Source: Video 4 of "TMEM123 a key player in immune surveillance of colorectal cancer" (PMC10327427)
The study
The authors examine TMEM123, a mucin-like membrane protein, in human T lymphocytes. They live-label T cells with a fluorescent anti-TMEM123 antibody, culture them with HT-29 colorectal cancer cells and film them by spinning-disk confocal microscopy.

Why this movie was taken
It is a high-resolution, dark-background view of labelled T cells from these co-culture experiments. Green is wheat germ agglutinin (WGA), marking T cell membranes; red is the anti-TMEM123 antibody; white arrows point to the red label. Single panel. The printed clock runs from 140 to 200 min; scale bar 5 µm. No silencing treatment is mentioned for this view. Unsure: whether these are CD8+ or CD4+ cells, whether they come from patients or healthy donors, and whether any cancer cell is in view.

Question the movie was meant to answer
Where is the TMEM123 label relative to the T cell membrane, and does its position or amount change over time?

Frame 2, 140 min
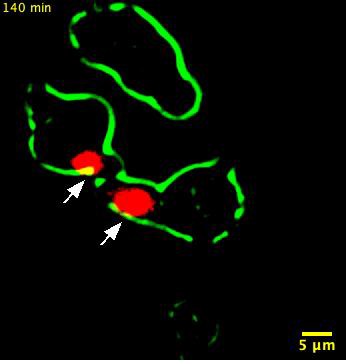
These are human T lymphocytes outlined by WGA, a lectin that binds sialic acid and N-acetylglucosamine on surface glycoproteins. TMEM123 is a mucin-like protein spanning that membrane, and a live-bound antibody reports where it sits. Migrating T cells are known to polarise into a leading edge and a rear uropod, where other mucin-like proteins gather, such as PSGL-1 [PMC3619129] and CD43 [PMC3826749]. The movie asks whether TMEM123 is similarly confined, and whether its position or amount changes.

At 140 min, TMEM123 is already strongly polarised in two neighbouring cells, which were absent from this plane at 130 min. Each carries a single compact mass, about 5 µm long in one and 7 µm in the other, at the end where the two cells nearly meet, and the rest of their outlines lack detectable label. The elongated third cell shows none, so the visible label differs between cells.

Each mass overlaps WGA only along one edge and otherwise lies within the outline. That could mean a membrane cap curving out of the optical plane, or antibody-bound protein partly taken inside; one section cannot separate these. The bivalent antibody may itself have promoted clustering. Uropods are the likeliest identity for these ends, since in the paper's wider co-culture film labelled T cells carry TMEM123 at a narrow tail and several are joined tail to tail. Here the direction of travel is still unknown, and no cancer cell can be identified. The gaps in the WGA outlines probably reflect thresholding rather than broken membranes.

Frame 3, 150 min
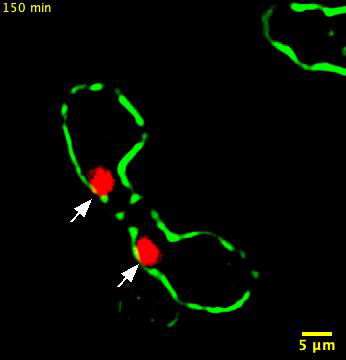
The two TMEM123-positive T cells reshape and draw apart while their polarity holds: their label masses separate from about 10 to 14 µm, centre to centre, yet each stays at the narrow end facing its partner. Keeping that position through this much deformation suggests the protein is anchored or trapped there, probably by the actin cortex as for other uropod mucins. Rounded bodies moving away from tapered, labelled ends fit trailing uropods, though one interval cannot establish sustained migration.

WGA-positive fragments still span the neck between them, so they may remain attached. Two T cells adhering rear to rear, or sister cells finishing division, could both look like this; without a DNA or midbody marker it stays open.

The lower cell's mass covers less area, which could mean compaction or a different optical section rather than lost protein. Both masses still meet WGA along one edge only, leaving surface cap versus internalised label unresolved. The unlabelled neighbour has left its place; the TMEM123-negative cell now at the field's edge may be the same one.

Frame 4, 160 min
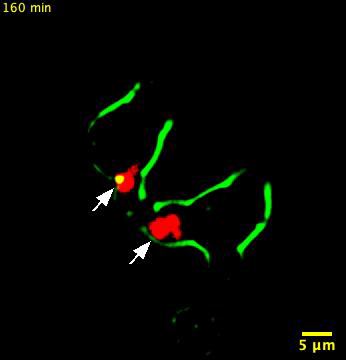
The paired T cells stop drawing apart and pivot about their shared neck. Their TMEM123 masses come back from about 14 to 10 µm apart, while the cell bodies swing toward the same side. The separation at 150 min was therefore not the start of free migration. That does not count against uropods: T cells held together by their tails would pull apart and pivot in this way, and tail-joined, TMEM123-labelled pairs occur in the paper's wider co-culture film. A persistent tether or adhesion at the neck is likely, though still unproven.

TMEM123 stays at the neck end of both cells but changes form. The upper mass shrinks to about 3 µm with a short projection, and the lower one spreads into lobes. Lobing suggests a cluster of membrane folds or vesicles being remodelled, probably by the cortex.

In the upper cell, a WGA-positive spot about 1.5 µm wide now sits within the label, as a membrane fold or a vesicle carrying both would. The lower mass lies mostly inside the WGA outline, with no clear overlap. This could mean some internalisation, but the WGA outlines are also much less complete than at 150 min, so a shifted optical plane is as likely. The opposite area changes nearly cancel, leaving about 28 µm² of label against 31 µm² before.

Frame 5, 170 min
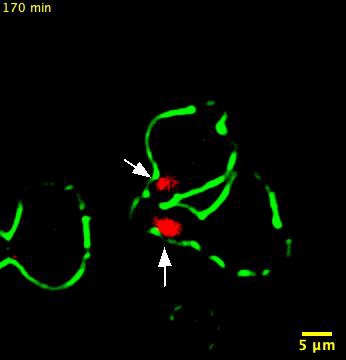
The upper T cell swings around the shared neck and folds its flank against its partner. Its TMEM123 mass travels about 7 µm while the lower one barely moves, bringing the two within about 7 µm of each other. The facing WGA-lined membranes now meet near the neck and again farther out, leaving a gap between them. This hinge-like motion strengthens the case for persistent adhesion or a tether, as between joined tails, though it cannot exclude sister cells.

TMEM123 stays at the neck end of both cells and does not spread along the new contact, so membrane apposition alone does not recruit detectable protein there. The visible label shrinks in both cells, by about half in the upper and 40% in the lower, while WGA outlines become more complete again. The upper mass also becomes ragged and patchier, and the lower loses its lobes. Compaction, dispersal below detection, shedding, bleaching of the antibody dye or a focal shift at the necks could explain this. The WGA spot inside the upper mass is gone, weakening my earlier internalisation argument.

Another T cell enters with only a tiny TMEM123 speck at its constriction, possibly a weaker version of the same polarity.

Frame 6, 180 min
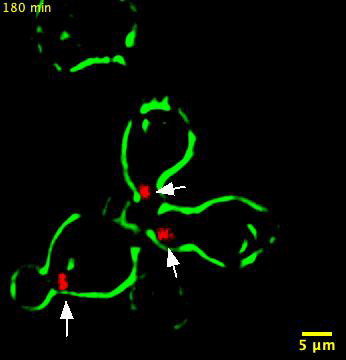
The two paired T cells swing apart again while their necks stay together. The contact between their flanks is lost and the bodies now point about 90° apart, yet their TMEM123 masses remain about 8 µm apart. The flank contact was therefore temporary, while the neck is the more persistent link. WGA-lined membrane curves around a small space there, but one section cannot show whether the cells are adherent or still connected.

TMEM123 stays at both constrictions, beside WGA without clear overlap. The label keeps shrinking: the pair's two masses together cover about 7 µm² against 16 µm² at 170 min, with the larger loss in the lower cell, and they are dimmer too. WGA is as bright as before, so the fall is specific to the antibody signal, whether from compaction, loss, bleaching or a shift in focus.

A T cell at the left, probably the one that entered at 170 min, has advanced about 9 µm toward the pair. Its TMEM123 is now a clear mass where the body narrows into a trailing lobe. This supports the uropod reading, with label near the rear neck rather than the tip. The earlier speck may therefore have been a glancing section rather than weaker polarity, a warning against reading label area as amount.

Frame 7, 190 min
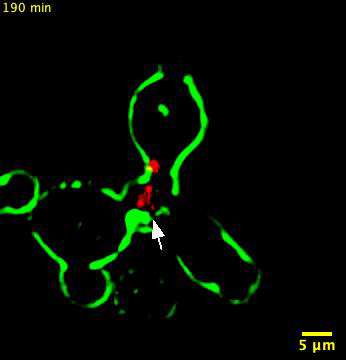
The paired T cells rearrange around the junction again, and visible TMEM123 stays there. The upper cell's mass shifts about 4–5 µm with its receding constriction and now overlaps WGA along one edge, so at least part probably lies at or just beneath the membrane; most remains inside the outline. The cell that is probably its partner now points away from the junction, with no label in its visible outline. The nearest resolved part of that outline lies about 11 µm from the second, fragmented TMEM123 mass, so its neck has either stretched thin, left the optical plane or let go.

The fragmented mass, about 5 µm from the first, therefore has no clear owner. It could belong to an unseen partner neck, to the left T cell, which now borders the junction, or be a piece split from the upper cell's mass. The left cell has an unlabelled constricted lobe and touches a second unlabelled rounded profile at the field's edge. Which of these was its trailing lobe at 180 min is unclear, so its rear-neck cluster may have moved, dispersed or left focus. A thick WGA accumulation beside the fragments suggests crowded or folded membrane where the cells meet. The fragmentation fits stretching or splitting of a cluster. Total label covers only slightly less area than at 180 min but is dimmer, and neither release nor overall loss of TMEM123 is established.

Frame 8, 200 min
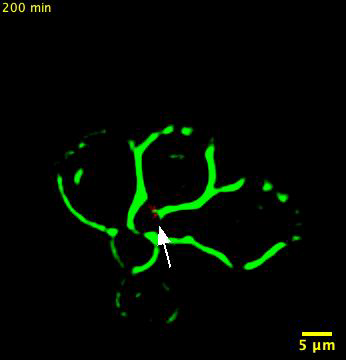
The three T cells draw together around the junction and press their flanks into broad contacts. The upper cell's body moves in by about 9 µm, its partner swings toward it, and the left cell closes against its other side. WGA now marks shared borders roughly 10–14 µm long that fork where the cells diverge, as expected when adherent membranes are too close to resolve separately. The cells converge on the same neck region again, so flank contacts form and break around a longer-lasting hub, although the partner's neck was not resolved at 190 min and an unbroken link is not shown.

Detectable TMEM123 falls from two masses to one faint, ragged speck under 2 µm wide, about 1 µm² at most. This is the steepest step of a decline under way since 140 min, when the label covered about 43 µm². The speck touches the inner end of the border between the original pair, so its position persists, and the new contacts again recruit no visible label. WGA stays strong, making wholesale signal loss unlikely. Dispersal below detection, degradation after uptake, shedding, bleaching of the antibody dye or movement out of focus could each explain the drop. The movie therefore supports stable localisation at the neck better than true loss of TMEM123.

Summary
Two T cells keep TMEM123 concentrated in one compact patch each, at the narrow end facing the other, while their bodies repeatedly change shape. The patches are about 5 and 7 µm long at 140 min, and the rest of the WGA-lined outlines lacks detectable label. The cells draw apart by 150 min, pivot by 160 min, fold flank to flank at 170 min and swing open by 180 min. Their necks stay close through 180 min, so a lasting adhesion or tether there probably acts as a hinge. At 190 min the partner's neck is not resolved.

A third T cell enters by 170 min, shows a TMEM123 mass beside its trailing lobe at 180 min and borders the junction by 190 min. At 200 min the three cells press together along broad borders. The label shrinks throughout, leaving only a faint speck near the neck.

These ends are probably uropods. In the paper's wider co-culture film, labelled T cells carry TMEM123 at a narrow tail and gather tail to tail in pairs and rosettes. In other work, ERM proteins link uropod receptors such as PSGL-1 to actin [PMC3619129]. A similar anchor could hold TMEM123 here, but the movie does not show one.

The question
The movie answers this partly. On position, TMEM123 is confined to the neck end of the paired cells, beside or just inside the WGA-marked membrane. Overlaps are small, clearest at 140, 150, 160 and 190 min. Each cell keeps its mass there through 180 min; at 190 min a second, fragmented mass at the junction has no clear owner, and the last speck at 200 min lies there too. Single optical sections cannot separate a curved surface cap from internalised antibody.

On amount, the visible label declines progressively: about 43 µm² at 140 min, 31 at 150, 28 at 160, 16 at 170, 10 at 180 (third cell included), 9 at 190 and 1 or less at 200, dimming as it shrinks. WGA brightness holds. Bleaching, focus, dispersal, shedding or degradation could explain this, so true protein loss is not shown.

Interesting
1. The neck outlasts the flank contacts, which form at 170 min, are lost by 180 min and form again by 200 min. Uropod-to-uropod adhesion is the likelier cause, given the tail-joined cells in the wider film; a midbody bridge between sister cells is not excluded. I am fairly sure of the persistence to 180 min and less sure of the cause. Imaging DNA, tubulin and a midbody marker in full z-stacks, and blocking LFA-1–ICAM-1, would test this.

2. The broad flank contacts at 170 and 200 min gain no visible TMEM123. Contact alone may not recruit it, or bulky mucins may be excluded from close contacts. I am moderately confident in the absence, given the falling signal. Tagged TMEM123 filmed with actin and phospho-ERM markers, with and without ROCK inhibition, would test anchoring.

3. The label falls most of the way before the third cell reaches the junction, so that contact cannot explain the whole decline, though it might add to the last step. In the wider film the total visible label rises rather than falls between 140 and 200 min as cells come and go, so the fall here need not be general. Occasional labelled specks lie apart from any visible cell there, which fits shedding but does not prove it. A bleaching control, monovalent Fab labelling, acid stripping of surface antibody and a metalloprotease inhibitor would separate fading, antibody-induced clustering, uptake and shedding.

